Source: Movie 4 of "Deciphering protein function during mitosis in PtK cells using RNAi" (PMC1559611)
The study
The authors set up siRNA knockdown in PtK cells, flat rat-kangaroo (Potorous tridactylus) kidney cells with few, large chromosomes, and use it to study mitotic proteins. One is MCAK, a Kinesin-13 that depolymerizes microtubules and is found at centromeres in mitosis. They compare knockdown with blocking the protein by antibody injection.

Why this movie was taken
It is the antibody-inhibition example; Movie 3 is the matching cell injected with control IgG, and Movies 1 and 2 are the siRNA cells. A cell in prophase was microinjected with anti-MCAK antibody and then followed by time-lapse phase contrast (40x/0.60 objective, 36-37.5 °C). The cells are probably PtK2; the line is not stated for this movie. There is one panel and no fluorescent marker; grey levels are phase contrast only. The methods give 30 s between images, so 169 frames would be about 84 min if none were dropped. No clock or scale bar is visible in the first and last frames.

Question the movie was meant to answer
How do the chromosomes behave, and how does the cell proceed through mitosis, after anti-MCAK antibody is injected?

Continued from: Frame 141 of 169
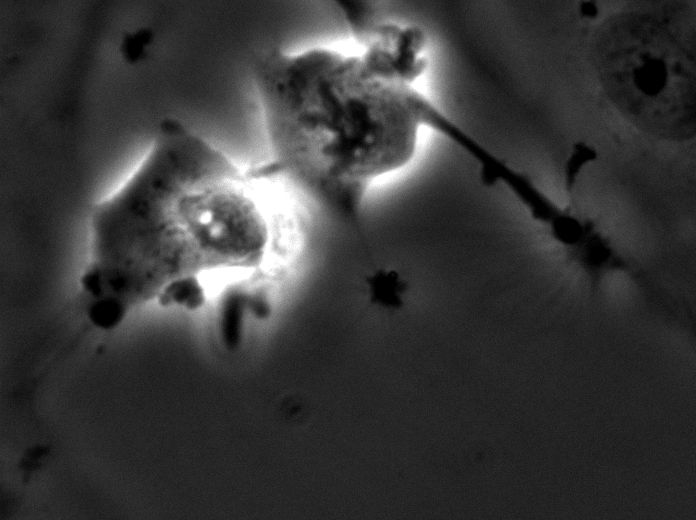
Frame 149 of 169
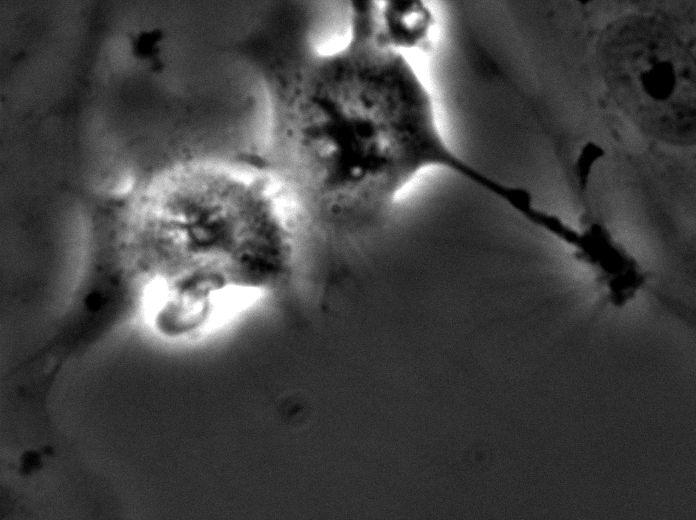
The daughters have begun to respread while their cortices stay unstable, about 16 min after anaphase onset (at 30 s per image). Around each thick cell body a thin, flat margin appears by frames 146-149. The right daughter's advances over the ground below it, probably through actin-driven protrusion and new adhesions as Cdk1 activity falls.

In the right daughter, a large bulge rises from the top at frames 143-144, and by frame 145 a granule-filled lobe takes up most of the cell, with a crease separating it from the rest. By frame 146 the body has relaxed, but large dark blebs swell around its upper end at frames 146 and 147 and are gone by frame 148. Cortical tension probably drives cytoplasm from side to side.

Its chromosomes still form radiating rods at frame 149, so the clumping I saw at frame 141 was probably not telophase decondensation. The left daughter stays round and shows a compact, branched central clump, probably its chromosomes; the oval body at frame 141 was therefore less likely a nucleus than granule-rich cytoplasm. The probable midbody remains between the daughters, with no sign of abscission.

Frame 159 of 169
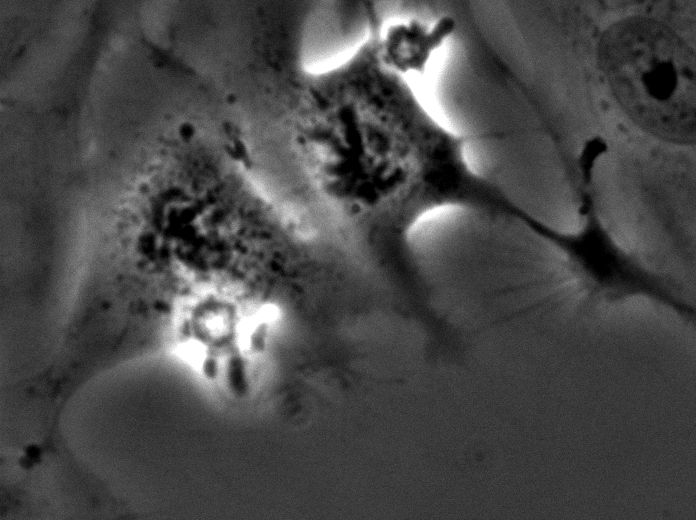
The daughters move further into mitotic exit, spreading back onto the substrate while their chromosomes remain condensed, about 20-21 min after anaphase onset (at 30 s per image). The left daughter flattens quickly: its bright rim is gone by frame 151, granules disperse around the chromosomes, and it becomes broadly angular by frame 156, without the earlier swings back to rounding. Renewed adhesion and actin protrusion probably drive this. The right daughter extends a broad process downward from frame 154, while its beaded anchoring strand becomes smooth and widens, probably as cytoplasm refills it.

Blebbing persists only locally. Below the left daughter, dark finger-like bulges come and go around a rounded, refractile protrusion, suggesting that cortical repair there is incomplete.

The right daughter's chromosomes form a bar with short arms on its sides, and the left set loosens into separate dark pieces by frame 159, though flattening also makes it easier to resolve. Neither has a smooth nuclear outline or nucleolus, unlike the neighbour. The probable midbody remains at their border, so abscission is not evident.

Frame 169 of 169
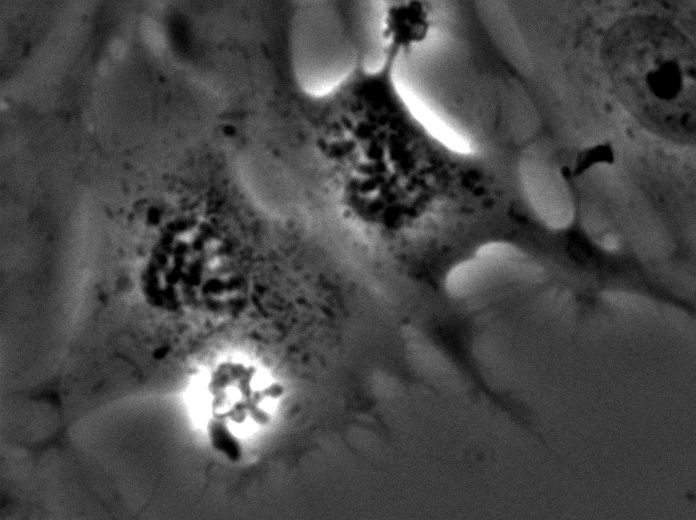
The daughters appear to pass into telophase while they keep respreading, about 25-26 min after anaphase onset (at 30 s per image). In each, the separate rods become a more compact, lobed mass with pale gaps by frames 164-169, and the left one gains a smoother, curved outer border. Nuclear envelope is probably reforming on the chromatin, but no complete outline or nucleolus is visible and flattening improves resolution, so decondensation has barely begun.

The left daughter spreads its short, thread-like granules, probably mitochondria, through flat cytoplasm, and its lower margin turns ragged as it protrudes. The right daughter fills its concave edge with lamella. Its upper blebbing cluster ends on a thin stalk, and the left one keeps bulging, so both may be poorly attached fragments. The probable midbody shrinks to a small spot, so abscission is unresolved.

The injected cell thus completed segregation and cleavage, and no separate chromatin mass that could be a left-behind chromosome is visible between the daughters. About 46 min from envelope breakdown to anaphase is not in itself evidence of a delay and needs comparison with controls. The stray chromosome probably congressed before anaphase, but which daughter received its chromatids cannot be seen.

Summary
The mitotic spindle captures condensed chromosomes by their kinetochores, bi-orients sister chromatids, then separates them once the checkpoint is satisfied. MCAK normally helps by removing tubulin at microtubule ends. At 30 s per image, the injected cell stayed in prophase while drawing in its margins. Its nuclear outline frayed from about 9 min, and the envelope had probably broken down by 11-12 min (frames 23-25). Its chromosomes clustered and fanned around clear zones for about 25 min, then formed an edge-on plate by about 42 min (frame 84), with one arrowed chromosome left beyond it. The plate then splayed (frame 98). The stray shifted inward and probably joined the others at about 50-51 min (frames 100-103), and a rosette followed (frames 105-114), probably because the spindle tipped toward the viewing axis. Anaphase began at about 58-59 min (frames 116-119), and the furrow cut in at about 65 min (frames 130-131), with vigorous blebbing. The daughters respread, joined by a probable midbody, and appeared to enter telophase by 82-84 min (frames 164-169). Abscission was not seen.

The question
The movie answers this partly. After anti-MCAK injection most chromosomes aligned slowly, and at least one stayed off the plate (arrowed, frames 81-99), probably congressing late. The cell still entered anaphase and cleaved, so the antibody did not block mitosis. The companion movies suggest a delay, if all were taken at 30 s. The IgG-injected cell of Movie 3 aligned all its chromosomes about 15 min after envelope breakdown and entered anaphase at about 31 min, against about 46 min here. The control-siRNA cell of Movie 1 took about 22-23 min, and the MCAK-siRNA cell of Movie 2 took over 40 min, also with an arrowed unaligned chromosome. Removing MCAK from mitotic structures in other cells likewise delays congression modestly (PMC11870468). One cell per condition cannot establish a delay, and neither final segregation of the stray nor the degree of inhibition can be seen.

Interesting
First, the stray chromosome apparently congressed, and anaphase began about 7-8 min later (frames 103-119). MCAK block may therefore slow productive attachment and leave the checkpoint waiting, without preventing it. Confidence is moderate to low, because a focus change interrupts its track at frame 99. Labelled kinetochores and Mad2, followed through anaphase, would show attachment, checkpoint silencing and any lagging.

Second, the plate gave way to a rosette (frames 84-114). The spindle probably tipped, as later anaphase implies two poles, but partial loss of alignment is possible. The IgG cell kept its plate edge-on until anaphase. I am moderately sure of tipping. Three-dimensional imaging of labelled centrosomes and kinetochores, with IgG controls, would decide.

Third, the cell blebbed from anaphase and its daughters swung between rounding and flattening for about ten minutes (frames 124-149), and bulging protrusions outlasted respreading (frame 169). The MCAK-siRNA cell also blebbed strongly in cytokinesis, whereas the control-siRNA cell did not and the IgG cell showed only small bulges before its movie ended. The instability is clear, but a link to MCAK is only a guess: normal polar relaxation, injection damage, light stress or looser attachment could contribute. Counting blebs in many cells per condition, labelling actin and myosin II, and lowering the light dose would separate these.

